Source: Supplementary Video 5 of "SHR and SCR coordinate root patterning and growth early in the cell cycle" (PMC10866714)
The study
SHR is a mobile transcription factor made in the central tissues of the root and needed for the formative division that splits the ground tissue into endodermis and cortex. shr2 mutants lack this division and have a single ground tissue layer. The authors switch SHR-GFP on with dexamethasone in living shr2 roots and follow single nuclei over time.

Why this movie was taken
It follows one cell (white box) in a growing SHR:GAL4-GR UAS:SHR-GFP 35S:H2B-RFP shr2 root given a low dose of dexamethasone (0.02 µM). Registered median longitudinal confocal slices. Magenta, H2B-RFP (nuclei); green, SHR-GFP. Left panel, both channels; right panel, SHR-GFP only, with the same box. 68 frames, 15 min apart; the printed clock (h:min:s) runs from 00:17:24 to 17:02:23. Scale bar length is not stated.

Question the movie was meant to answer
After weak induction, how does the SHR signal in the boxed cell's nucleus change over time, and does that cell divide, when and in which orientation?

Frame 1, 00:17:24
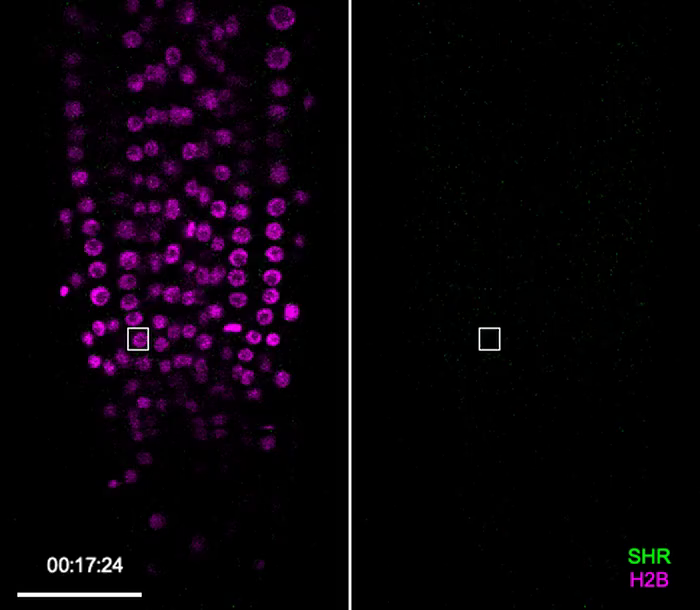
This is the growing tip of an Arabidopsis root, where H2B-RFP marks the chromatin of dividing cell files: the central stele, flanked on each side by ground tissue, then epidermis and root cap. In wild-type roots, SHR made in the stele moves one layer outward, where SCARECROW helps hold it in nuclei. Together they activate targets including the cyclin gene CYCD6;1, and the ground tissue daughter cell divides periclinally (new wall parallel to the root's long axis) into endodermis and cortex. Without SHR, shr2 keeps one ground tissue layer, whose cells still divide transversely to lengthen the file. Here dexamethasone should release GAL4-GR into stele nuclei to drive SHR-GFP; the low dose probes how a cell responds to a weak, gradual supply.

The system is still essentially at its uninduced baseline: SHR-GFP shows no nuclear signal above noise, in the stele or the boxed cell, though protein below detection can't be excluded. The boxed cell lies at the rootward end of a probable ground tissue file, near the stem cell niche, and its rounded, uncondensed nucleus indicates interphase. The meristem is already cycling: on the opposite side, probably also in ground tissue, a compact chromatin plate lies across the file, as expected for metaphase before a transverse division.

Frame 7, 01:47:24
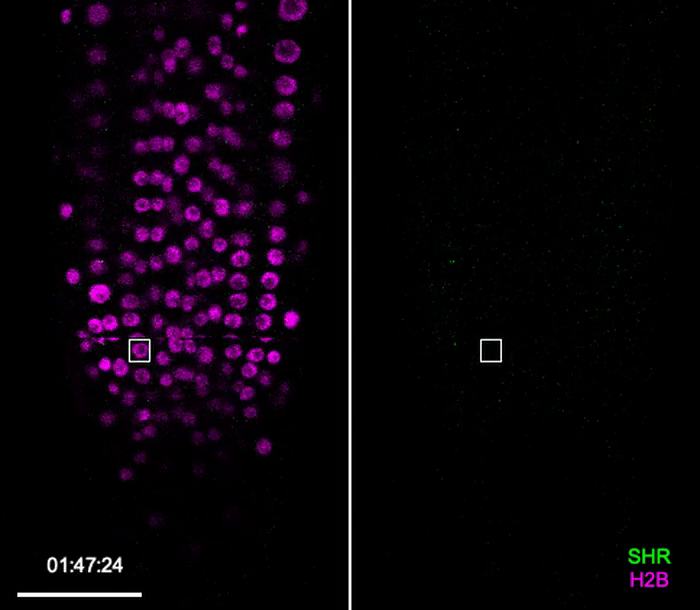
SHR-GFP remains undetectable while the root carries on its ordinary cell cycle. After almost two hours on the clock, neither the stele nuclei nor the boxed nucleus exceeds the scattered noise. That fits the delay expected from a relay in which GAL4-GR must enter nuclei, *SHR-GFP* must be transcribed and translated, GFP must mature, and the protein must then move outward from the stele. At this dose each step is probably supplied weakly.

The boxed cell stays in interphase, its chromatin dispersed around a dark centre, probably the nucleolus, where H2B is sparse. Across the root, the metaphase cell noted earlier had split its chromatin into two sets along the file by 00:32, and both daughters now have rounded nuclei. This confirms a transverse division, which without detectable SHR only lengthens the file. A stele cell also separated its chromatin lengthwise. The thin streaks just shootward of the box are a scan seam, not mitotic plates.

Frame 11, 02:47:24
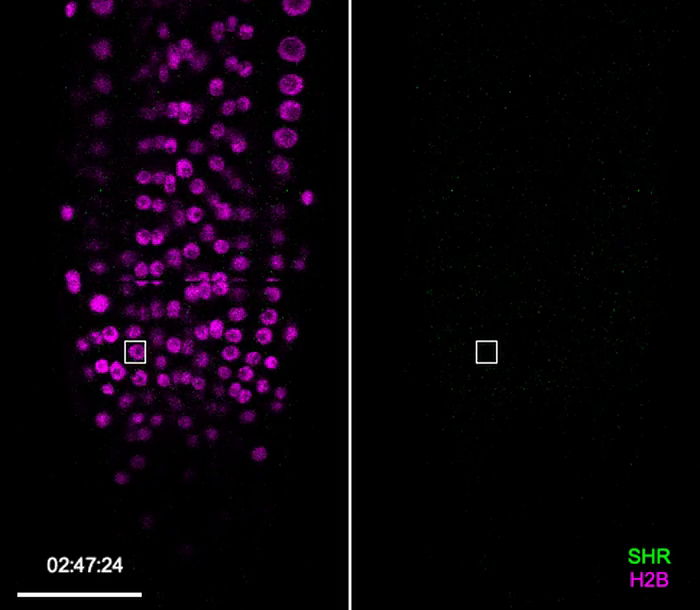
SHR-GFP has still not accumulated to a detectable level: another hour on, neither the stele nuclei nor the boxed nucleus stands out from the scattered speckle. The boxed cell therefore shows no sign yet of receiving the cue, although a few molecules could already be present below detection. GAL4-GR may be driving too little transcription at this dose, or new protein may still be below detection while GFP matures; the movie cannot separate these.

The boxed cell stays in interphase throughout, its nucleus rounded with dispersed chromatin around the probable nucleolus, and no condensation or plate appears. H2B-RFP cannot distinguish G1, S and G2 here, so how close the cell is to mitosis is unknown. That matters because SHR would have to arrive before the cell commits to a division plane.

I see no clear new mitosis nearby; the nuclei that briefly look doubled lie on the shifting scan seam, so they are not evidence of division.

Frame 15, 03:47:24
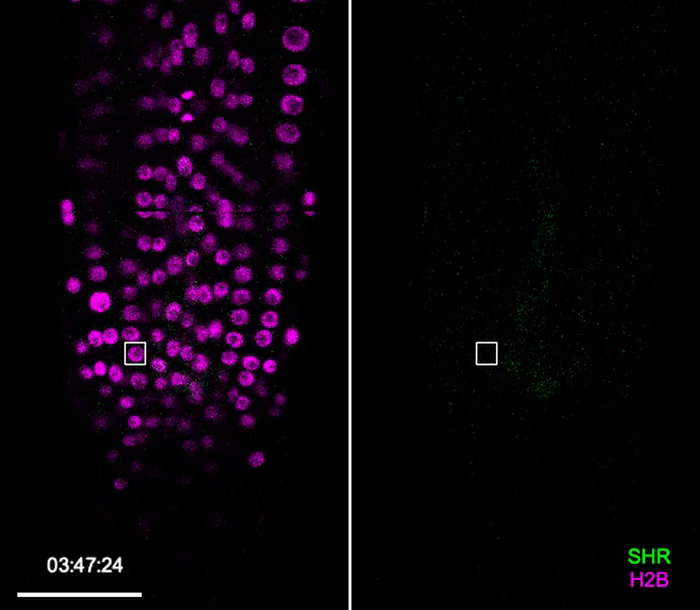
SHR production has now crossed the detection limit in the stele, where the *SHR* promoter drives GAL4-GR. SHR-GFP first shows as a faint haze in the rootward stele, near the stem cell niche, around 03:17. It strengthens there by 03:32, and by 03:47 also extends shootward along the central files. The haze is diffuse rather than confined to nuclei, as expected in the stele, where wild-type SHR occupies both cytoplasm and nucleus. The rootward lead may reflect stronger promoter activity or denser cytoplasm in these small cells; the movie cannot tell which.

The boxed nucleus still has no SHR-GFP above noise, so the source is active before the target shows detectable protein. Movement outward is probably still too slight to see. Its chromatin remains in interphase form, leaving time for SHR to arrive before mitosis.

Farther shootward, a stele cell condensed its chromatin by 03:32 and separated it lengthwise by 03:47, an ordinary transverse division in progress.

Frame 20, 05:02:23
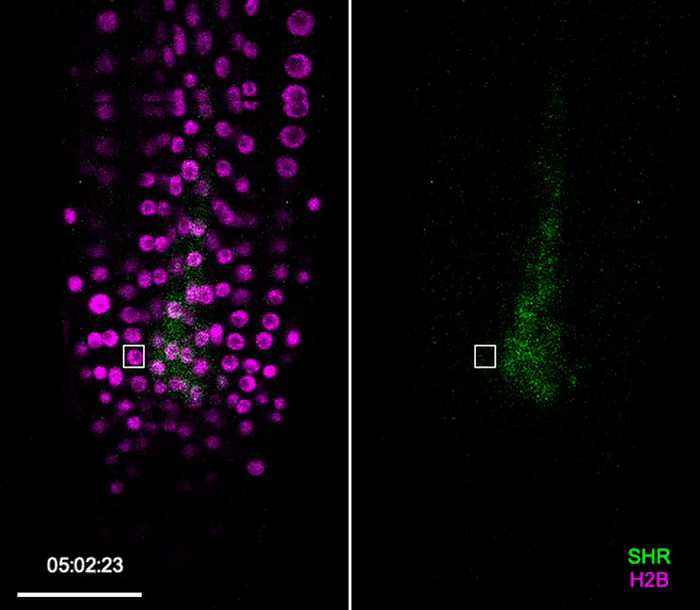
SHR production in the stele is now rising steadily. SHR-GFP brightens from frame to frame, most strongly beside the stem cell niche, and tapers shootward along the central files. Stele nuclei that carried only H2B-RFP now overlap with SHR-GFP, while the spaces between them also fill, so the protein occupies both nucleus and cytoplasm, as reported for wild-type vascular cells (PMC4946880). That cytoplasmic pool is probably what feeds movement through plasmodesmata.

The first SHR is probably reaching the boxed cell. From 04:47 its nucleus carries a trace about three times its earlier background, less than two hours after the stele switched on, and the nucleus just rootward gains a similar trace. A neighbouring outer-layer nucleus stays dark, so this is not general haze. On the opposite flank near the niche, two nuclei just outside the stele show clearer SHR-GFP from about 04:32, so outward movement has begun on both sides.

The boxed cell stays in interphase. The shootward stele cell's separated chromatin rounded into two daughter nuclei by 04:17, completing nuclear division along the file.

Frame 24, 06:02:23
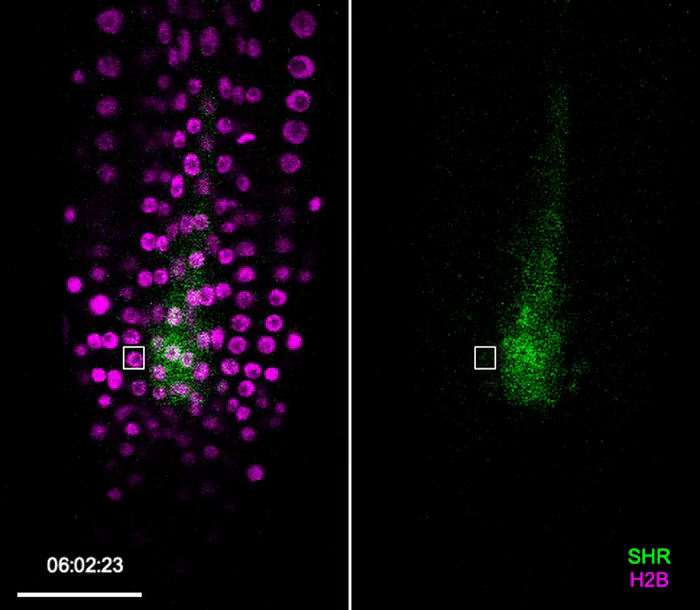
The stele is still raising its SHR output, and the boxed cell is now importing it. SHR-GFP beside the niche almost doubles over the hour and spreads farther shootward along the central files. Several stele nuclei stand out slightly from the haze, so part of the pool is probably retained in nuclei while much stays cytoplasmic and potentially mobile.

The boxed nucleus has gained SHR-GFP steadily since 04:47 and by 06:02 holds about seven times its pre-induction background, though far less than the stele. The grains lie over the whole nucleus, its outer half included, so they are not stele light spilling outward. The nucleus just rootward rises in step. On the opposite flank, the two nuclei outside the stele have held SHR-GFP since 04:32. The boxed chromatin is still in interphase.

On the opposite flank farther shootward, a cell near the stele–ground tissue boundary formed a slanted plate by 05:32 and split its chromatin roughly lengthwise by 05:47. A probable ground tissue cell above it went from a rounded nucleus at 05:47 to a plate across its file at 06:02, consistent with an upcoming transverse division without detectable SHR.

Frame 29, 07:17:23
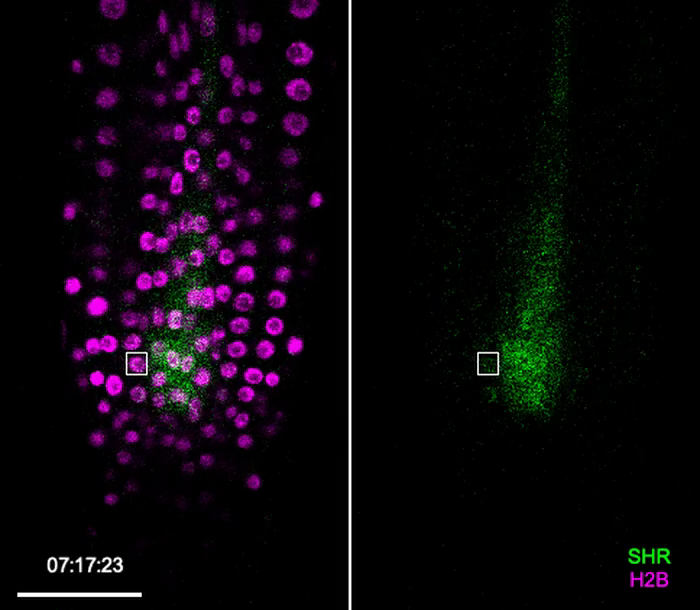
SHR is now accumulating in the ground tissue while its source has stopped growing. The boxed nucleus roughly doubles its SHR-GFP between 06:02 and 07:17, the nucleus just rootward reaches a similar level, and the next nucleus shootward begins to follow. The signal is weak and grainy but rises over successive frames and stays in nuclei, as expected if moving SHR is imported and retained there. The boxed chromatin remains in interphase, so SHR is arriving well before visible mitotic entry.

The stele's output peaks beside the niche around 06:17–06:47 and is slightly lower by 07:17, while a thin trail of SHR-GFP now reaches through the central files to the shootward edge of the field. On the opposite flank, the two nuclei outside the stele have lost part of their earlier SHR-GFP, so the two sides received it at different times.

The probable ground tissue cell that formed a plate at 06:02 separated its chromatin along the file by 06:17, and both daughter nuclei were rounding by 06:32. This transverse division, without detectable SHR there, again only adds cells to the file.

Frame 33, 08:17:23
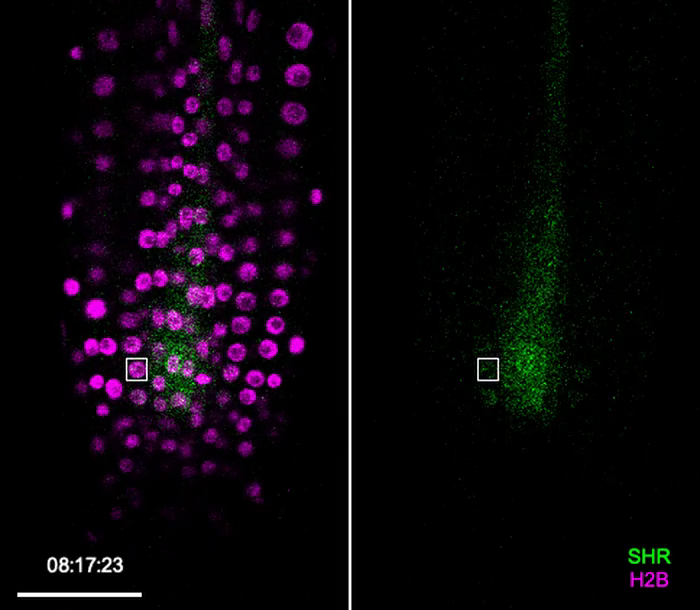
The boxed nucleus reaches its highest SHR-GFP around 07:32 and is already about a quarter lower by 08:17. Its peak follows the stele's by roughly an hour, which fits import from a source that has begun to fade. The nucleus just rootward, somewhat brighter than the boxed one, and the weaker nucleus shootward hold their SHR-GFP through the hour, so at least three neighbours in and beside this file share the exposure. On the opposite flank, weak patches persist over nuclei just outside the stele. Near the niche the stele has lost about a quarter of its SHR-GFP since 07:17, while H2B-RFP there has barely changed, so synthesis is probably falling behind turnover and export.

The boxed chromatin remains in interphase. Two neighbouring stele cells farther shootward, with enlarged nuclei at 07:17, formed plates across their files by 07:32, separated lengthwise by 07:47 and had rounding daughters by 08:02: ordinary transverse divisions. At 08:17 a stele-margin nucleus across from the box is compact and flattened across the file, probably in metaphase.

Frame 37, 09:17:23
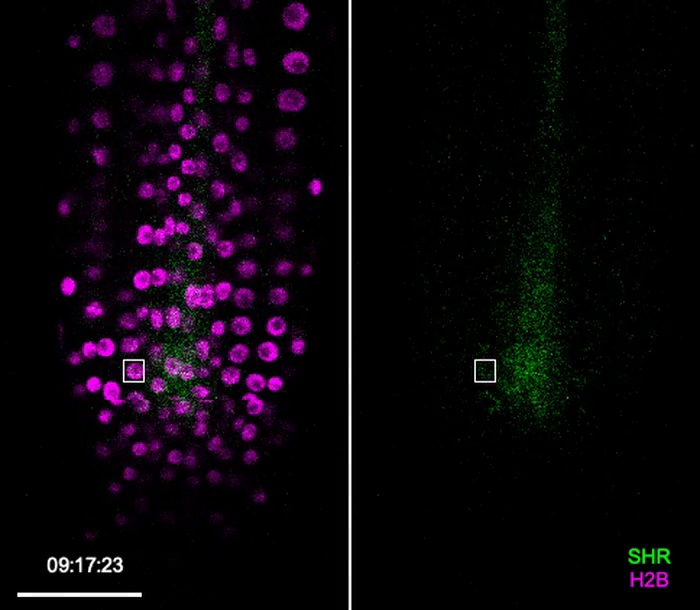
The boxed nucleus keeps a weak but real SHR pool while its source declines. Its SHR-GFP at 09:17 is about 60% of the 07:32 level, and its two neighbours in line still carry nuclear signal; the rootward one, brightest through 09:02, is distorted by a scan seam at 09:17, so its scattered grains are not evidence of loss or division. Stele SHR-GFP beside the niche has fallen to about half its peak although H2B-RFP there is nearly unchanged, so turnover and export now probably exceed the weak synthesis; bleaching of GFP could add to this.

The boxed chromatin remains in interphase, so the cell has carried SHR for more than four hours without visible mitotic entry. Within the SHR-expressing stele, a cell farther shootward formed a plate across its file by 08:47, separated its chromatin lengthwise by 09:02 and had rounding daughters at 09:17. The stele-margin cell in metaphase at 08:17 separated its chromatin lengthwise by 08:32. SHR's presence in the stele thus does not preclude a transverse division.

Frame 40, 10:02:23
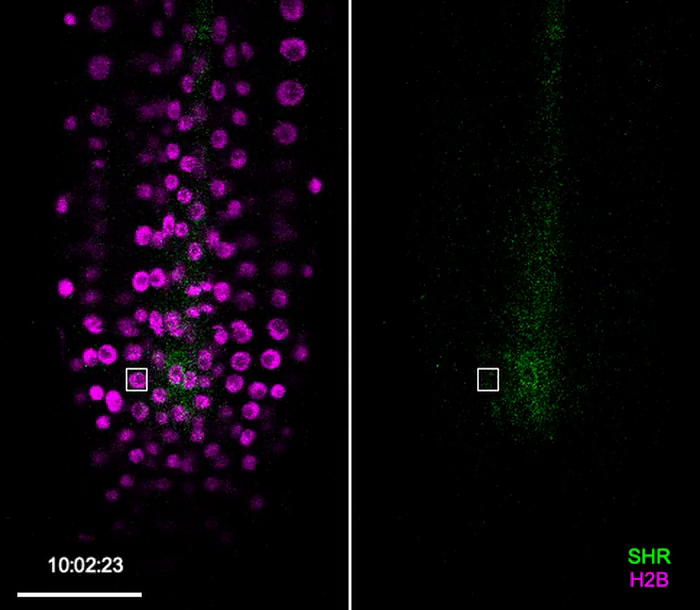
SHR is draining from the boxed nucleus while the cell stays in interphase. Its chromatin surrounds a clear probable nucleolus, and by 10:02 its SHR-GFP has fallen to about 40% of the 07:32 level, still several times the pre-induction background. At 09:32 the box sits partly off the nucleus, so that frame cannot be read as loss. The nucleus just rootward keeps a somewhat stronger patch, and the shootward one a similar or weaker patch.

The stele continues to lose SHR-GFP and near the niche holds about 40% of its peak, so supply and nuclear pool fall together. One nucleus near the niche is ringed by SHR-GFP at 10:02, either nuclear protein excluded from the nucleolus or a cytoplasmic rim.

Two side-by-side stele cells within the SHR domain, with enlarged nuclei until 09:32, form plates across their files at 09:47 and separate their chromatin lengthwise by 10:02. Their near-synchrony may reflect shared ancestry. On the boxed flank, an outer-layer cell separates its chromatin lengthwise by 09:32, without detectable SHR. Both sites fit transverse divisions that lengthen files.

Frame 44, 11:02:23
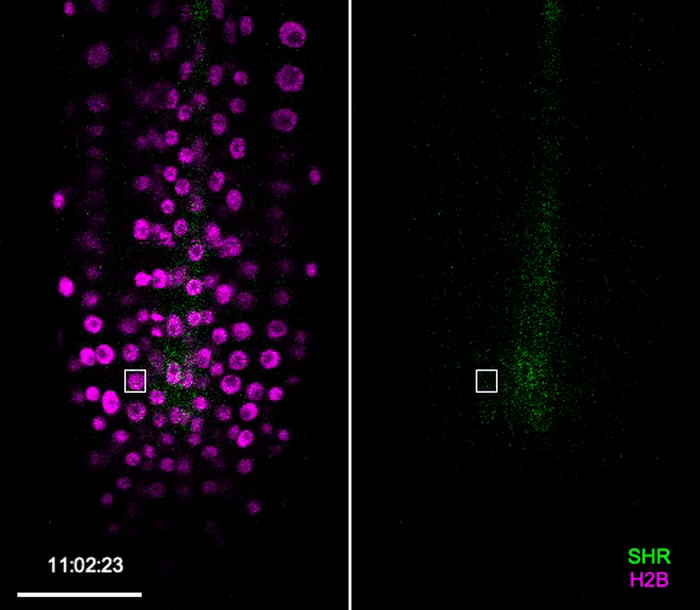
The boxed cell remains in interphase with a shrinking SHR pool. Its chromatin fills a rounded nucleus about a tenth larger in section than at the start, and its SHR-GFP varies between about a quarter and 40% of the 07:32 level through the hour, lowest at 11:02. The nucleus just rootward also declines but keeps a weak patch. SHR in the stele near the niche falls to about a third of its peak, so the whole relay is fading together rather than holding a steady level.

Division continues around this falling signal. The paired stele cells that separated their chromatin at 10:02 had rounding daughter nuclei by 10:32. A stele cell farther shootward separated its chromatin lengthwise by 10:17, and another, nearer the niche, compacted at 10:47 and separated lengthwise by 11:02. All fit transverse divisions within or beside the SHR domain.

Shootward of the box, at the stele margin and probably in the pericycle, a large rounded nucleus seen through 10:47 is a compact plate across its file at 11:02, probably metaphase before another transverse division.

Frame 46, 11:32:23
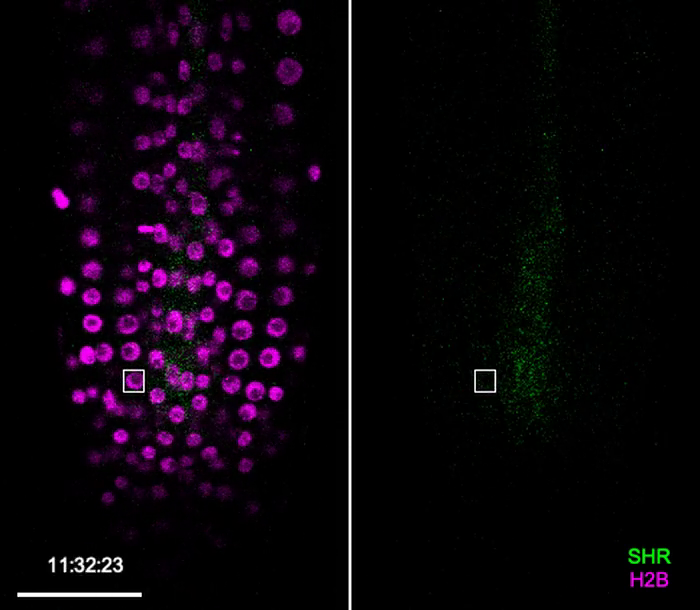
The boxed cell remains in interphase, its chromatin dispersed around a clear probable nucleolus, and its SHR-GFP is down to about a fifth of the 07:32 level. More than eight hours after the stele began making detectable SHR, this cell has taken up SHR and lost most of it again without dividing. The nucleus just rootward loses its visible SHR-GFP patch at 11:17, but its H2B-RFP dims too, so a focal shift contributes. The stele pool also steps down at 11:17, partly for the same reason, on top of its continuing decline.

The probable pericycle cell in metaphase at 11:02 separates its chromatin lengthwise by 11:17, and both daughter nuclei are rounding by 11:32. The next cell shootward in its file forms a plate across the file at 11:32. On the opposite flank, farther shootward, a probable plate at 11:17 has split lengthwise by 11:32. All fit transverse divisions; none suggests a periclinal one.

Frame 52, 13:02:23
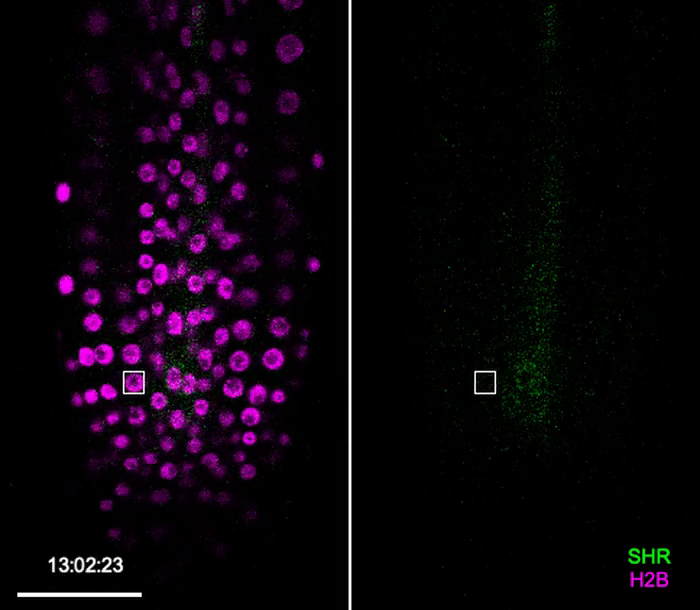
The boxed cell is still waiting in interphase: its nucleus stays rounded, with dispersed chromatin around the probable nucleolus, and only a residue of SHR-GFP is left, about a sixth of the 07:32 level by 13:02. The source is no longer falling steeply. SHR-GFP in the stele beside the niche holds near a fifth of its peak from 11:32 to 13:02, while H2B-RFP stays bright, so a little synthesis may now roughly balance loss. Near the niche, the haze still leaves darker spots, probably nucleoli or partly excluded nuclei.

The nucleus just rootward of the box has regained clear H2B-RFP by 13:02, but its SHR-GFP patch has not returned. Its pool, the brightest in this group until about 10:02, has therefore really fallen; a focal shift does not explain it.

The probable pericycle plate seen at 11:32 separated lengthwise by 11:47, and its daughters were rounding by 12:02. Together with its neighbour's division, this leaves four compact nuclei in line, so the file lengthened without adding a layer.

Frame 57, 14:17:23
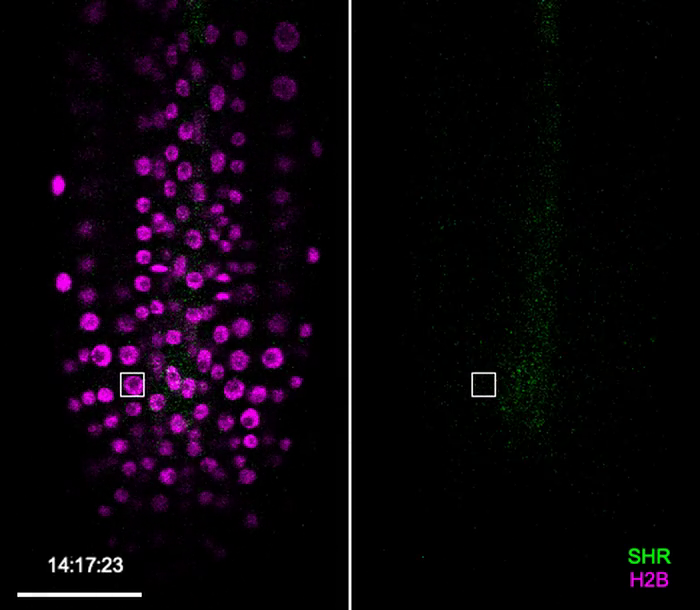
The meristem keeps proliferating while the boxed cell remains in interphase and loses nearly all its SHR. Its SHR-GFP drops to about twice the pre-induction background, hard to see by eye. Its rounded nucleus is now about 45% larger in section than at the start, with a clear gain since 13:02, which fits growth toward mitosis, but its chromatin is uncondensed. The stele source persists at a low level, slightly below that at 13:02.

The nucleus just rootward of the box forms a plate across its file at 13:17 and has split lengthwise by 13:32, one set nearer the box and a fainter one rootward; both have become separate nuclei by 14:17. This neighbour held more SHR than the boxed cell between about 07:00 and 10:00, yet it divided transversely.

In the stele, one cell near the niche forms a plate at 13:17 and separates lengthwise by 13:32. On the opposite stele margin, one cell follows the same schedule, and another goes from plate at 14:02 to lengthwise separation at 14:17. A stele cell on the boxed side forms a plate across its file at 14:17. These divisions extend files without adding layers.

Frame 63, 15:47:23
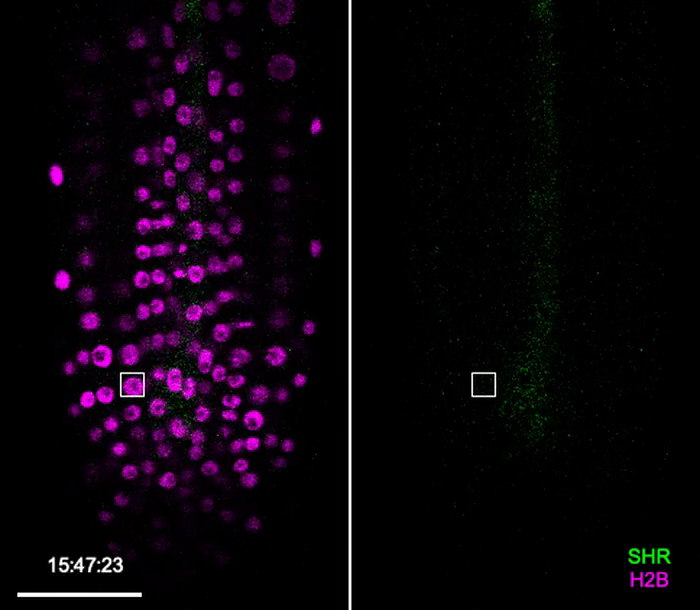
The boxed cell still has not entered mitosis: its chromatin stays dispersed in a large rounded nucleus, and its SHR-GFP is only marginally above the pre-induction background. The stele source is weak and slowly fading, so it no longer maintains the nuclear pool the boxed cell built around 07:30. Whatever SHR set in motion then must persist without detectable SHR, or rely on a residue too small to see.

The boxed cell's approximate counterpart across the stele, a probable ground tissue cell beside the niche, does divide. Its large nucleus compacts across the file by 15:02 and its chromatin separates by 15:17. The next cell rootward forms a plate across the file at 15:17 and separates lengthwise by 15:32. By 15:47 smaller nuclei lie in line along the root, so both divisions look transverse, although both cells had held SHR-GFP from about 04:32. Shootward on that flank, another probable ground tissue cell forms a thin plate across its file at 15:47.

In the stele, the plate seen at 14:17 separates lengthwise by 14:32. On the opposite margin, a large oval nucleus forms a plate at 15:02, splits by 15:17 and has rounding daughters by 15:32. A central cell goes from plate at 15:32 to lengthwise separation at 15:47.

